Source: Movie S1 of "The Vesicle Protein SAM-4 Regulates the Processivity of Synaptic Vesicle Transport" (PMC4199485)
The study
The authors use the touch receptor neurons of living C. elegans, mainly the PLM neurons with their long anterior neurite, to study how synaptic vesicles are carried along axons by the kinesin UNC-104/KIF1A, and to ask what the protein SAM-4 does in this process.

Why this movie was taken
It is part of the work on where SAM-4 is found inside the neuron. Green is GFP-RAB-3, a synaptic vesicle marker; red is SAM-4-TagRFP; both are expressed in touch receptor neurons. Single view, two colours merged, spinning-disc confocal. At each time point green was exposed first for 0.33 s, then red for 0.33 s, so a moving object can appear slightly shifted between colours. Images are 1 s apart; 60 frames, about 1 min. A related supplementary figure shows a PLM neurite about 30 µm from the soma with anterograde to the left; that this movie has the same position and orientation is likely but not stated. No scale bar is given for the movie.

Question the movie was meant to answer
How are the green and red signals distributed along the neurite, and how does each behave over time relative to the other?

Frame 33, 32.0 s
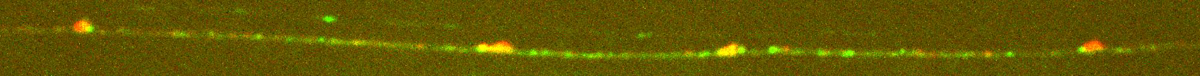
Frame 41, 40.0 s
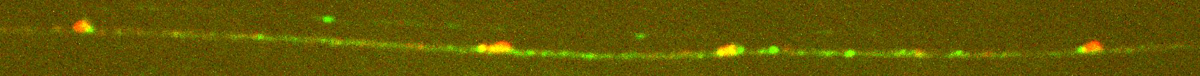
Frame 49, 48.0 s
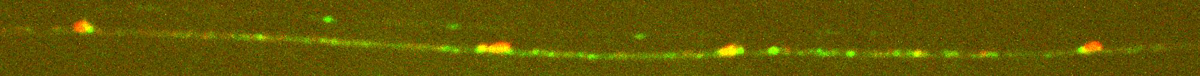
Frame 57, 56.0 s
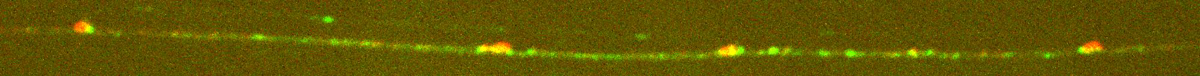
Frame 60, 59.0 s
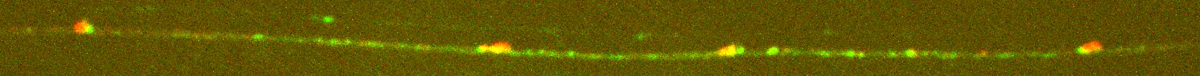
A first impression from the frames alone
A fixed SAM-4 punctum gains RAB-3 from both sides and then starts to creep left. Seen: this punctum is SAM-4-dominated and holds its place, within small jitter, for most of the movie. From about 46-48 s RAB-3 builds up on it, the balance shifts toward RAB-3, and from about 48 s the combined spot drifts slowly left. Inference: vesicles may tether to a stationary SAM-4 structure and bring enough active UNC-104 to drag it, or SAM-4 may help start motion there. This would be a loading-then-moving sequence rather than co-transport of a ready-made carrier. Alternatives are TagRFP bleaching, which exaggerates the shift toward RAB-3, and a RAB-3 cluster growing on the left, which moves the combined centroid without moving SAM-4.

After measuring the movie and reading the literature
A vesicle cluster gains cargo and creeps forward
In one living worm neuron, one spot of the transport protein SAM-4 really did slide a few hundred nanometres in the last 13 seconds of the movie while a synaptic vesicle marker built up on it, but the slide and the first gain began together within about two seconds, so which caused which cannot be told, and only two of the five SAM-4 spots that could be followed showed such a forward shift with a gain.

What cannot be settled comes first. There is one recording; the paper's other two movies are its split channels. Whether loading precedes motion was tested and is unresolved: the lag is 0 frames, 95% -2 to +2. Cause and motor are untested.

What is seen is solid for one SAM-4 spot. Fitting red alone, it sits at x = 918.7 ± 0.4 px in frames 39-47 and reaches 912.3 by frame 60, from a change point at frame 46. Large accumulations and several small puncta hold to about half a pixel. The shift is about 0.4 µm if my scale estimate from Fig S6B holds. RAB-3 on the spot rises from 8.0 to 10.3 at frame 46 and to 13.2 at frame 55, with red near 8 throughout. The second gain is a spot that comes from the left and merges; the first appears on the right, without a resolved incoming track.

The story of a fixed structure that is first loaded and then dragged is weaker. The spot was not stable: part of it lay to the right in frames 25-38 and rejoined. It carried RAB-3 from frame 1. By frame 54, before the larger gain, 62% of the displacement was done. A neighbour at x 986 stepped left at frames 46-49, before its own RAB-3 peak. Of five trackable SAM-4 puncta, two show a clear leftward shift with gain.

Some measurements go against my more ordinary reading. The creep comes in two bouts, frames 46-50 and 55-60, separated by a rest, and each bout coincides with a green step. Shifts of 2 px or more occur in 3 of 10 blocks with RAB-3 gain and 1 of 26 without. This is post hoc and few, one of the three goes right, and co-moving carriers would give the same pattern, but a causal link is not excluded.

My best reading is a paused mixed cluster that exchanges carriers and slowly moves (about 60%). Its speed is about 40 times below the 1.2 µm/s anterograde runs of Fig 5. One RAB-3 cluster without clear SAM-4 enrichment also parked and left.

The paper says SAM-4 and RAB-3 move together; Fig S6B shows a different, fast particle. Paused RAB-3 clusters that release carriers are known in PLM (PMC11234195). What is left as new is one SAM-4-containing spot that moved while gaining RAB-3. Simultaneous imaging of many puncta would decide the order.

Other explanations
(1) Loading then dragging by newly arrived UNC-104: about 20%. For: both gain steps at 919 coincide with the two bouts of motion; 3 of 10 gain blocks against 1 of 26 other blocks show a shift of 2 px or more; at 986 shift and gain are associated (r=-0.92, overlapping autocorrelated windows). Against: 7 of 10 gain blocks show no such shift (786 gains about 22 twice and moves -0.7 and -0.8 px); of the 3 that do, one (421) goes right, so leftward is 2 of 10; no lead of loading over motion; the speed in the second bout equals the first despite more RAB-3; 986 moves before its RAB-3 peak. (2) Local neurite or cytoskeletal shift at f46-49: about 15%. For: 919 and 986 go left together and green 850 jumps. Against: green 955, between them, goes +2 px; 772, 787 and 1081 are still; neurite height is steady within about 1 px. (3) Artefact (bleaching, bleed-through, merged-centroid illusion): under 5%. Red alone moves, and away from the first green gain; red flux is nearly constant.

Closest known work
Nearest opened: PMC11234195 (passages): GFP-RAB-3 carriers in PLM pause at and mobilize from a paused vesicle cluster at the branch point. Same neuron and marker; differs in one colour, branch site, and single carriers leaving rather than a whole cluster creeping. What is left as new is only that SAM-4 is in one such spot, which moved about 0.4 µm while gaining RAB-3, n = 1. PMC4199485 (source, passages and figures opened): SAM-4 and RAB-3 move together; no merging onto a parked spot described. PMC3103415 (passages): synaptic vesicle and active zone carriers share pause sites and pause more when another vesicle is there; cultured neurons. PMC11081264 (passages): heterogeneous carriers dependent on UNC-104; it cites Vasudevan et al. 2023 on 'vesicular reversals and stationary cargo clusters', closest by title but not found and not read. PMC7478246 (passages): BORC myrlysin and separate lysosome and precursor carriers. PMC10527734 (passages): precursor vesicles in packets or aggregates.

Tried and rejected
Rejected as causes: whole-field drift, bleaching, duplicate frames, saturation, bleed-through, merged-centroid illusion. Cross-channel registration: the large accumulations have different colour layouts (offsets +6, 0, +1, -4 px), thin segments 0 and -1, so the 1-2 px green lead after f55 is not interpreted. Green cross-correlations in 880-950 and 960-1010 were poor (0.62, 0.31) and not used. Tracks of dim peaks jumped by about 4 px and were not used. In a check a 1D red track gave larger shifts for some accumulations (724: +2.7 px, 500: -0.5, 486: +0.7) than cross-correlation (0.2-0.5 px); I trust the latter because these are broad and saturated, but the disagreement stands. A check failed on import; the flux part of a check failed and was redone in a check. The last literature search was refused.

